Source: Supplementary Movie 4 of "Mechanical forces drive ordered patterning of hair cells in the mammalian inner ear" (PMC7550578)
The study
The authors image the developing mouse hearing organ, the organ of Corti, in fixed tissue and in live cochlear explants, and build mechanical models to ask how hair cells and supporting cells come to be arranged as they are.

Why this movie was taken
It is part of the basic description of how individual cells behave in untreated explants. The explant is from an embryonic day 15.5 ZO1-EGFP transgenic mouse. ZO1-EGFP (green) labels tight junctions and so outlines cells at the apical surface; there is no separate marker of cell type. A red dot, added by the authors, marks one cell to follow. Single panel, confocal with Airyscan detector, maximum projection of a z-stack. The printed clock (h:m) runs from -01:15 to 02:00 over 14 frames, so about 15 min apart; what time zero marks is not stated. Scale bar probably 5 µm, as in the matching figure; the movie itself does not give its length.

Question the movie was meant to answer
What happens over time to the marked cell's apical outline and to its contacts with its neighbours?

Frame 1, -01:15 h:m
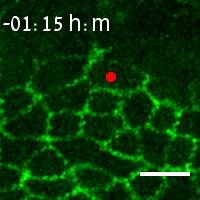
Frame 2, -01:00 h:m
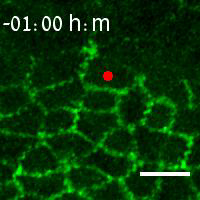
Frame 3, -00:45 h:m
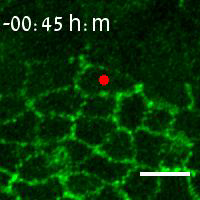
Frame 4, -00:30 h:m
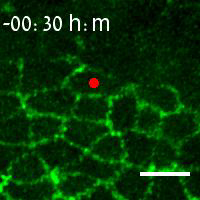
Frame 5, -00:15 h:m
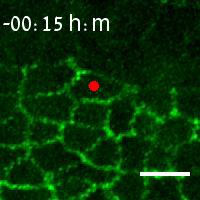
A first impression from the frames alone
Cell rows slide past each other before, during and after the marked cell's collapse. Frames: relative to the small neighbour, the centre of the deeper cell shifts steadily along the row direction. By eye, and if the bar is 5 µm, it starts about 2.5 µm to one side at -01:15, is almost in line at 00:15, and lies up to about 1 µm to the other side by 01:15. The two centres also come closer, from roughly 5 to 3.5 µm. Earlier notes put such motion down to explant drift, but uniform drift cannot change relative positions. Rigid rotation would need tens of degrees, yet the roughly row-parallel borders do not turn that much. Inference: local tissue shear runs through the whole movie, and the marked cell collapses within it. Shear could drive neighbour changes, help order the mosaic, or load the cell that is lost. Known: planar cell flow and convergent extension occur in the embryonic cochlea. Limits: only a few cells, and one border fades at -00:45.

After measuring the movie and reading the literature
Cell rows slide past each other during development
In a cultured mouse hearing organ, neighbouring rows of cells slide steadily past one another before, during and after one cell disappears from the surface, but this is an example of the tissue-wide shear that the source paper already reports as its main finding.

Some tests could not be run: there is no z-stack to fit tilt, no wider view of this explant, and no force or inhibitor test. The cause of the motion is therefore untested.

What is seen is clear. The young organ of Corti turns a disordered sheet into rows, and here, in one movie with one cell loss, deeper cells slide along the row relative to shallower ones. The deeper cell moves from 2.1 um on one side of the small neighbour to 0.4 um on the other by 01:15, at 1.1 um per hour; the reader's end point was too large. The centres approach from 4.7 to 3.7 um, largely because they come into line. All four pairs fitted across depth slide the same way.

Rotation leaves 84% of the relative motion of six cells; a stretch-and-shear fit leaves 28%, and its shear term survives dropping any one cell. Band correlation, checked on synthetic shear, and patch flow agree without segmentation. Flow is negative in 11 of 13 steps. The field rate, about 0.10 per hour, is similar before, during and after the collapse, so collapse is not its main cause.

Some measurements complicate this. The chosen pair slides two to three times faster than the field, a same-depth pair also moves, the two deepest bands barely differ, and contacts change. Local rearrangement adds to the shear.

Movie 1, also E15.5, shears in the same sense in 6 of 6 windows. Movies 3 and 7 do too but are crops of it, so the independent repeat is one field. At E17.5 the rate is lower: Movie 5 is weak but not zero, correcting my first draft, and Movie 6 is too short to decide; shear of 0.1 per hour injected into both was recovered.

This is the source paper's own message. Its abstract names tissue-wide shear that coordinates intercalation and delamination; Fig. 2a-c and Fig. S3a plot it, with the pillar row held static. This clip is Fig. 2e, shown as delamination. That shear drives neighbour changes and orders the mosaic is the authors' model, and a reviewer called the evidence indirect. A later paper credits them with the idea. What remains is a rate for one more clip. Whether shear loads the lost cell stays open. The observation is real, reasonably read, and not new.

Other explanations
1. Local intercalation and shape change around S, I, D, R instead of tissue shear. For: this pair exceeds the field mean, contacts change, same-depth R-S also moves. Against: shear across left, right and deep patches. Surely a contributor; about 9% as the whole explanation.
2. Inflow caused by the collapse. For: D-S slope -1.36 um/h in f6-9 against -0.89 before and -0.83 after, one pair and 4 frames. Against: field rates before, during and after agree within error. About 2% as main cause.
3. Rigid rotation. Leaves 84% of relative motion. Under 1%.
4. Tilt, focus or scanning. No z-stack is available, so not directly tested. Against: tilt foreshortens, while six-cell det is 0.98 (but 0.89-1.27 in leave-one-out); constant raster skew does not accumulate (inference). About 1%.
5. Cell misidentification. Against: smooth tracks; the authors' segmented Fig. 2e shows the same arrangement at 0, 0.5 and 1 h; segmentation-free flow agrees. Under 1%.

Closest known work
PMC7550578 (opened, source paper): same tissue, age, marker and the same row-parallel shear with intercalation and delamination; left over is only the measured rate in this one clip and its constancy across the collapse. PMC12419656 (opened at passages): credits the source paper with shear by lateral Hensen cells refining the pattern; no measurement of this kind in the passages read. PMC5593176 (abstract only): mentions convergent extension of the sensory epithelium; no live shear in the abstract.

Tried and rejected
Rigid rotation (leaves 84%). Dependence on one cell (6 of 6 leave-one-out fits keep the shear). Onset with collapse. Movie 4 as a crop of Movie 1 (match at most 0.44 against 0.97 for Movies 3 and 7), so Movie 1 could not supply its wider field. Gain of S-D contact (0 px in 11 of 11 frames). My first statement that E17.5 shows no shear: withdrawn, Movie 5 has a weak, non-zero rate. Not possible: z-tilt fit, wider field of this explant, inhibitor test.

